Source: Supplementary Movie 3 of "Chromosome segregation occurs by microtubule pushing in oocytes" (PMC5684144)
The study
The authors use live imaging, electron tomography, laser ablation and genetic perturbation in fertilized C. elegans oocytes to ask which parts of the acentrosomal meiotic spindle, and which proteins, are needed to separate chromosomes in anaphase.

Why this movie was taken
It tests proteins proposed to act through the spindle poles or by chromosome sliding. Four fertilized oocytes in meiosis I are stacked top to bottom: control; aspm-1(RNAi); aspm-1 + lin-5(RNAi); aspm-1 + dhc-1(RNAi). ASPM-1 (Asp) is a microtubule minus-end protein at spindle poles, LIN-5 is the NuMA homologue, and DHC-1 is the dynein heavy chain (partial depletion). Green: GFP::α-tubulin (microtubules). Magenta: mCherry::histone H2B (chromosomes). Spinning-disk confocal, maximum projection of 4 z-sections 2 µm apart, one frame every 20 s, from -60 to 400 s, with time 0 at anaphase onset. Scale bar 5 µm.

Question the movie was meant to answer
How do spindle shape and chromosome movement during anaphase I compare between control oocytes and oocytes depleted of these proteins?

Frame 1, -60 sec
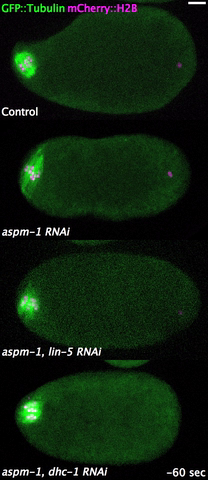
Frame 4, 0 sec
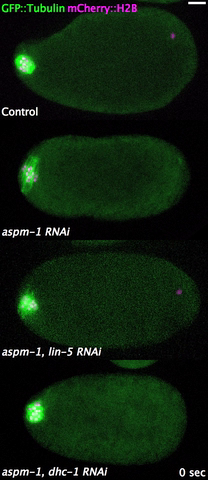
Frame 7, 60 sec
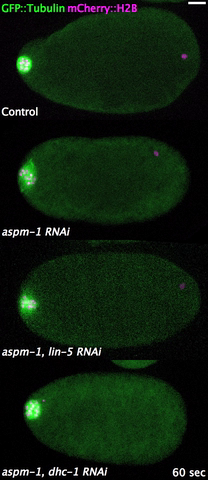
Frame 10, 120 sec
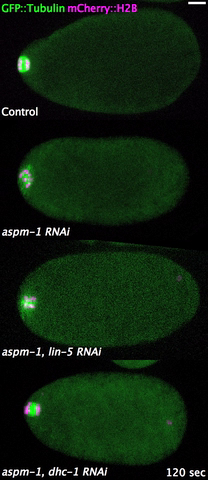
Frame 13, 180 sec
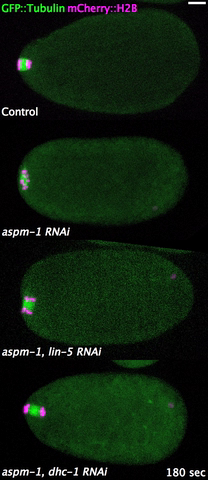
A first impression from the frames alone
The double-depleted spindles look more compact and segregate in clearer plates than ASPM-1 depletion alone. Frames: aspm-1 alone has long bundles splayed along the cortex, scattered chromosomes, and clear partition only by about 220-240 s. Adding dhc-1 depletion gives a compact blunt spindle with two clean sets by 100-120 s. Adding lin-5 gives a ragged but compact body with two bars by 120-140 s. Knowledge: ASPM-1, LIN-5 and dynein act together at meiotic poles, so a double depletion might be expected to look equal or worse. Inference: without ASPM-1, remaining LIN-5/dynein activity may pull or slide loose minus ends outward, perhaps along the cortex, and removing it lets the array collapse into a compact bundle. Weaker ASPM-1 knockdown when two RNAs are fed together, or viewing angle, could also explain it.

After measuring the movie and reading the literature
Neater double-depleted spindles: one example egg each
In this movie, worm eggs lacking ASPM-1 plus a second spindle protein have shorter, neater spindles than the egg lacking ASPM-1 alone, but with one egg per condition and no clear difference in the paper's averages, this need not be more than variation between eggs.

Without ASPM-1, the worm oocyte's meiotic spindle loses its focused poles and grows long. ASPM-1, LIN-5 and dynein are thought to work together at poles, so the reader was struck that double-depleted oocytes looked neater. The decisive test, per-oocyte spindle lengths for all three depletions, cannot be run: each is one oocyte here, and aspm-1+dhc-1 length was never published.

The difference in shape is real in these oocytes. At anaphase onset the aspm-1 spindle is 10.5 µm long, against 7.6 with lin-5 and 7.1 with dhc-1 co-depletion (control 6.9), in the same direction at three thresholds. Two clear chromosome sets appear at 120 s (+dhc-1), 160 s (+lin-5) and 200 s (aspm-1). Chromosomes are not more scattered in aspm-1 before anaphase (1.4-1.7 µm in all three).

The averages do not establish a general effect. Supplementary Fig 2a gives 9.15 ± 1.43 µm for aspm-1 (n=12) and 8.12 ± 2.2 for aspm-1+lin-5 (n=10); I calculate p = 0.22. That test is weak and its direction agrees with the movie. Given those spreads, one randomly chosen pair would differ this much in 8-16% of cases with no true difference. Mean separation curves overlap, with +dhc-1 slightly below aspm-1 alone (Fig 4d), unlike the movie.

Some results go against plain variation. The aspm-1 oocyte is ordinary for its group, and the dhc-1 oocyte is 1.5-2.2 SD shorter than the aspm-1 mean. For dhc-1, then, variation, weaker knockdown, tilt and real shortening all remain open.

Elsewhere, aspm-1+lin-5 looks compact in one of two movies: not in Movie 4, where the dynein-marked array is 15.1 µm against 12.1 in control and sets part only at 220 s, but yes in Movie 6, with dynein also impaired at 26 °C. Neither has an aspm-1-alone partner, and the Movie 4 marker is dynein rather than tubulin.

The proposed mechanism, leftover LIN-5/dynein stretching the array, is untested and sits badly with independent work: acute dynein loss lengthens these spindles by about 3.5 µm, and removing dynein on top of aspm-1(RNAi) left pole defects unchanged in 56 of 56 spindles (PMC8963883). That study scored splaying, not the doubles' length. The RNAs were injected, dhc-1 24 h after aspm-1, so dilution by feeding does not apply; knockdown was not measured.

I conclude that this is mainly a contrast between single examples (inferred), better supported for lin-5 than for dhc-1. What remains is one unmeasured quantity: 3D spindle length after aspm-1+dhc-1 depletion.

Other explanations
(1) Residual LIN-5/dynein stretches loose minus ends without ASPM-1 (reader's idea); about 10% for lin-5, 15% for dhc-1. For: both examples and the lin-5 mean go this way; dhc-1 oocyte is short for aspm-1; Movie 6 compact. Against: acute dynein loss LENGTHENS these spindles by about 3.5 µm (PMC8963883); dynein removal on aspm-1(RNAi) left pole defects unchanged in 56/56; Fig 4d overlap. These score splaying or single loss, so a length effect is not excluded.
(2) Weaker ASPM-1 knockdown in doubles; about 10% for lin-5, 20% for dhc-1. dsRNA was injected, not fed; dhc-1 dsRNA was injected 24 h after aspm-1 dsRNA, so mixing dilution does not explain that row, but knockdown strength was never measured. The nearly control length of the dhc-1 row would fit it.
(3) Viewing angle; about 15-20% as main cause, likely contributory. Four planes 2 µm apart, projected; tilt foreshortens. The lin-5 segregation axis swings from 95 to 175 then 14 degrees between 100 and 240 s. Cannot be removed without the z-stack.
(4) Clock alignment of time 0: may shift partition times, not length at -60 s. Untested.
(5) Display scaling: unlikely for length, since order holds at three thresholds.

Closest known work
PMC8963883 (opened; eLife 2022): nearest. Dynein degraded on top of aspm-1(RNAi) or lin-5(RNAi): pole defects not exacerbated and no new phenotype apart from losing kinetochore dynein (56/56 and 37/37 spindles); acute dynein loss alone lengthens spindles about 3.5 µm. Same: ASPM-1 and dynein removed together in C. elegans oocytes. Differs: pole splaying in fixed spindles, no length for the doubles, stronger dynein loss, no aspm-1+lin-5. PMC5684144 (source, opened): population averages show no clear single-versus-double difference. PMC5706958 (abstract only): NuMA brings dynein to minus ends in mammalian mitosis. Eight searches found no report of compaction by co-depletion; van der Voet 2009 and McNally 2016 were not read. Left as new: only the unmeasured aspm-1+dhc-1 spindle length.

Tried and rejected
Rejected: that the shown oocytes are tails of the length distribution (a check puts aspm-1 and lin-5 within about 1 SD of their own means). Chromosome split on Movie 6 row 4 first locked onto the text label, rerun with the label cropped; values there after 140 s, and in Movie 3 double rows after about 240 s, fail because the sets become separate components, and are ignored. Dynein haze at 1.25x background leaks into cortex in both oocytes; 1.5x used. Row-to-row tubulin intensity dropped for unknown display scaling. Dilution by feeding rejected from Methods.

